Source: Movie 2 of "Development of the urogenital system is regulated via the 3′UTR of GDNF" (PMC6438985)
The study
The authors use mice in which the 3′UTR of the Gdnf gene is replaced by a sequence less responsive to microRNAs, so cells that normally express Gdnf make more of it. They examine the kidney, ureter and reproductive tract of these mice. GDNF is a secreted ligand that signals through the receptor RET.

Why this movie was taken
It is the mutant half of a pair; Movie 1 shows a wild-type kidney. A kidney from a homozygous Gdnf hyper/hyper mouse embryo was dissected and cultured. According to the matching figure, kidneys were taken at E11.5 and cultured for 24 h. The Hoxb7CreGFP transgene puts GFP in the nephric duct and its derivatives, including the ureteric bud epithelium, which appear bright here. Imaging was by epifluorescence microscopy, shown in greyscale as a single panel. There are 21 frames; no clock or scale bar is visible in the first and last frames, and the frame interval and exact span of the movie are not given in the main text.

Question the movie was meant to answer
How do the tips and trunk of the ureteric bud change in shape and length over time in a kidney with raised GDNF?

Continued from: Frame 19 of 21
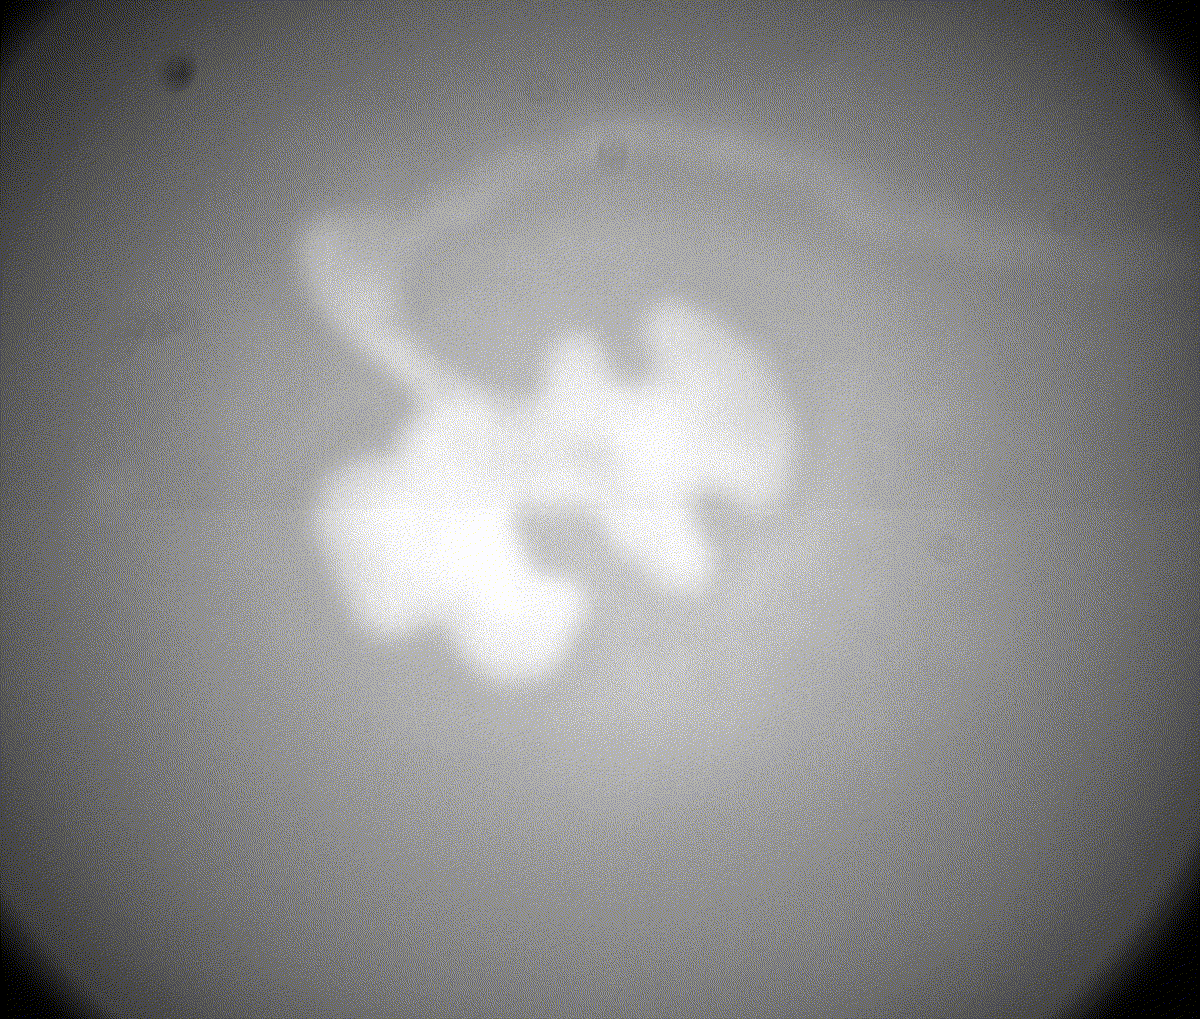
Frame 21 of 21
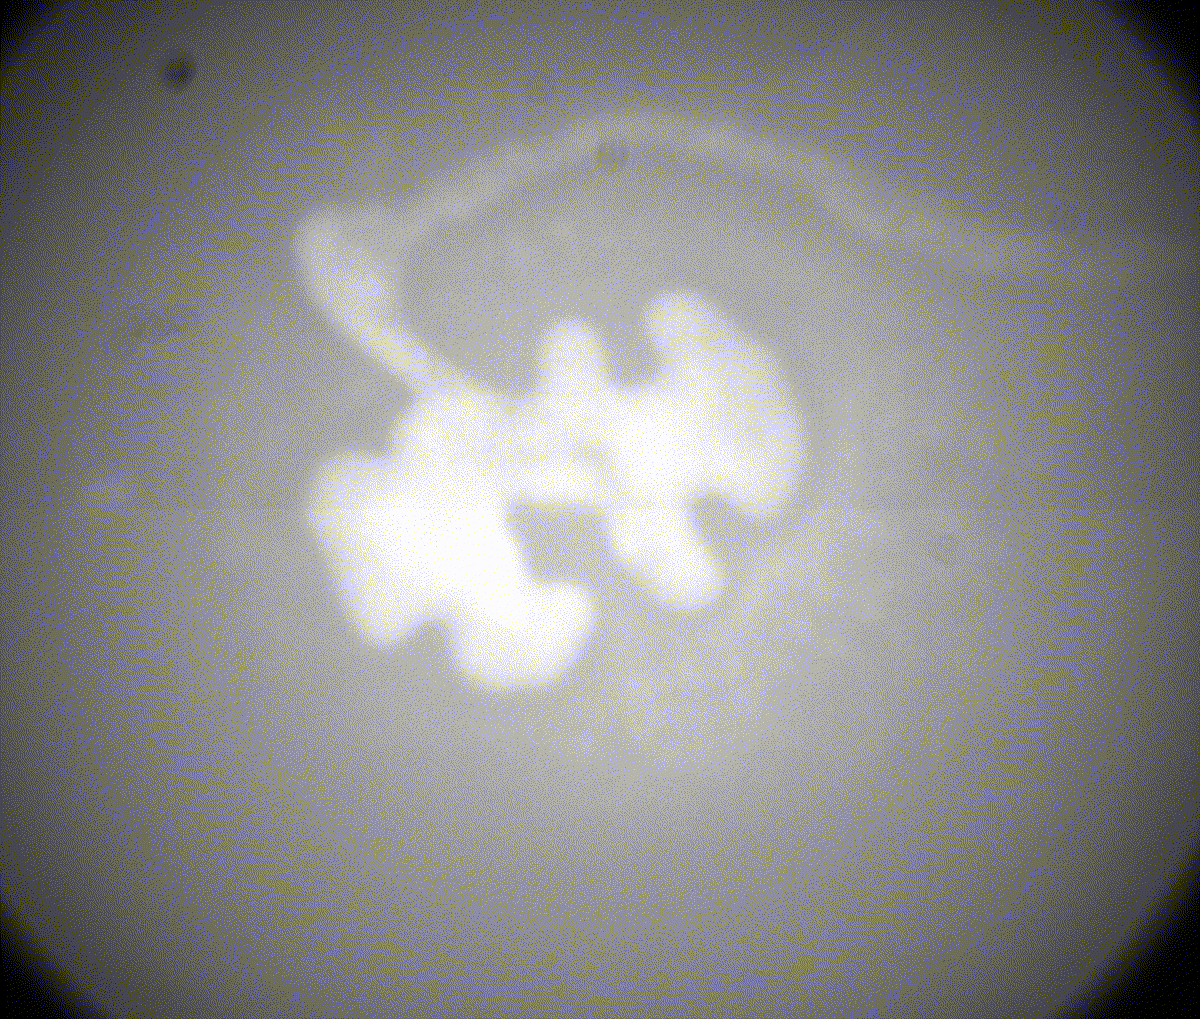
The bud keeps branching to the end, and new form appears at the tips. In the divided bulb, the cleft deepens further, the leading daughter broadens toward the lobed branch into a wide, flat-faced tip, and the outer daughter's stalk-side shoulder bulges out as a rounded corner. A notch now sets that corner off from the trunk base. Each daughter may be widening for another split, although neither has a new cleft across its leading face. In the lobed branch, the finger and the lower lobe both lengthen slightly, and the far lobe's corners spread further without its outer face splitting. Sharper focus accounts for some of the crispness, but these outward shifts are directional.

The dim patch in the branch centre is clear again, so its earlier fading was probably a focus effect; a lumen or a gap between branches remains possible.

The stalk barely changes in this interval, but over the movie it gains about a third of its length. The paired wild-type stalk gains about a quarter, from a start twice as long. The mutant trunk is therefore short mainly because it began short, and this pair does not show slower proportional extension. The lasting difference is at the tips, which stay about twice as wide as wild-type ones, as expected if excess GDNF–RET signalling keeps more cells in a tip state.

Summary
In a normal kidney rudiment, mesenchymal GDNF activates RET on ureteric bud tip cells, which proliferate, rearrange and split, leaving trunk cells behind. Here the mesenchyme should make excess GDNF. Hoxb7CreGFP shows only the epithelium. The frame interval is unknown; the matching figure reports 24 h of culture.

The bud starts with a swollen bulb and a two-lobed branch on a short stalk (frame 1), and barely changes by frame 4. By frame 7 the far lobe rounds into an ampulla and the bulb's face flattens. By frame 13 the bulb is cornered and faintly dipped, and a knob rises from the lobed branch's upper flank. The bulb is clearly cleft by frame 16, and the knob becomes a finger by frames 19–21. The cleft deepens to the end as its leading flank grows out and its floor recedes. Three ends become five, and further corners may foreshadow more splits. The stalk slims and gains about a third in length, mainly after frame 10.

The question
The tips start bulbous, broaden and develop corners (frames 7–13), then split unequally or extend side lobes (frames 16–21). The bulb's daughters share a broad base with almost no trunk between them; the finger and lower lobe lengthen as short, blunt branches. In the paired wild-type kidney a slim T with two tips becomes four narrow tips. If both movies share a magnification, the mutant bulb is about twice as wide as wild-type tips throughout. The wild-type stalk is about twice as long, and is several tip-widths long where the mutant stalk is about one.

Two differences are smaller than expected. The mutant stalk gains about a third of its length and the wild-type stalk about a quarter, so the mutant deficit was largely set before the movie began; the absolute gain is smaller in the mutant. Splitting is not clearly delayed: the mutant bulb's cleft appears around frames 11–14, between or alongside those of the two wild-type tips. Raised GDNF here thus goes with wide tips and a short starting trunk, not with blocked branching. Published *Gdnf* hyper/hyper kidneys likewise show enlarged buds and impaired stalks at E11.5 (PMC4682981), and the expanded tip pool has been linked to altered progenitor motility and cell cycle (PMC8180252). One kidney of each genotype, without scale or interval, cannot give rates or variation, and no cells are resolved.

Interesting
1. The finger emerges from the flank of an existing branch (frames 10–21), not from an obvious split tip. Excess GDNF might let trunk cells regain or retain tip behaviour, or this could be a delayed trifurcation. The wild-type kidney also grows a small bud from its trunk flank (clear by frames 19–21), and rare lateral branching is known in cultured kidneys (PMC4760680), so flank budding need not require excess GDNF. Confidence: emergence high, origin low. Test: three-dimensional light-sheet imaging with tip markers such as *Ret* or *Wnt11*, plus lineage tracing in both genotypes.

2. The stalk's middle roughly halves in width while it lengthens, ending about as slim as the wild-type stalk, which stays nearly constant. Its cells may intercalate, tip growth or explant spreading may stretch it, or the fainter inner strand may simply merge or leave focus. Nearly all the lengthening appears as the duct end moving away from the bud. Confidence: narrowing of the outline high, mechanism low. Test: track mosaic-labelled cells, measure division, and look for recoil after laser cutting.

3. A second, fainter strand runs beside the stalk toward the lobed branch, separated from the bulb's shoulder by a thin dark line. The line is visible through about frame 11 and no longer distinct by about frame 15. It could be a duplicated stalk merging with the first, a lumen between two walls of one tube, or a gap closed as the explant settles. Confidence: line high, identity low. Test: optical sections with E-cadherin and laminin staining at successive times, counting lumens and duct connections.

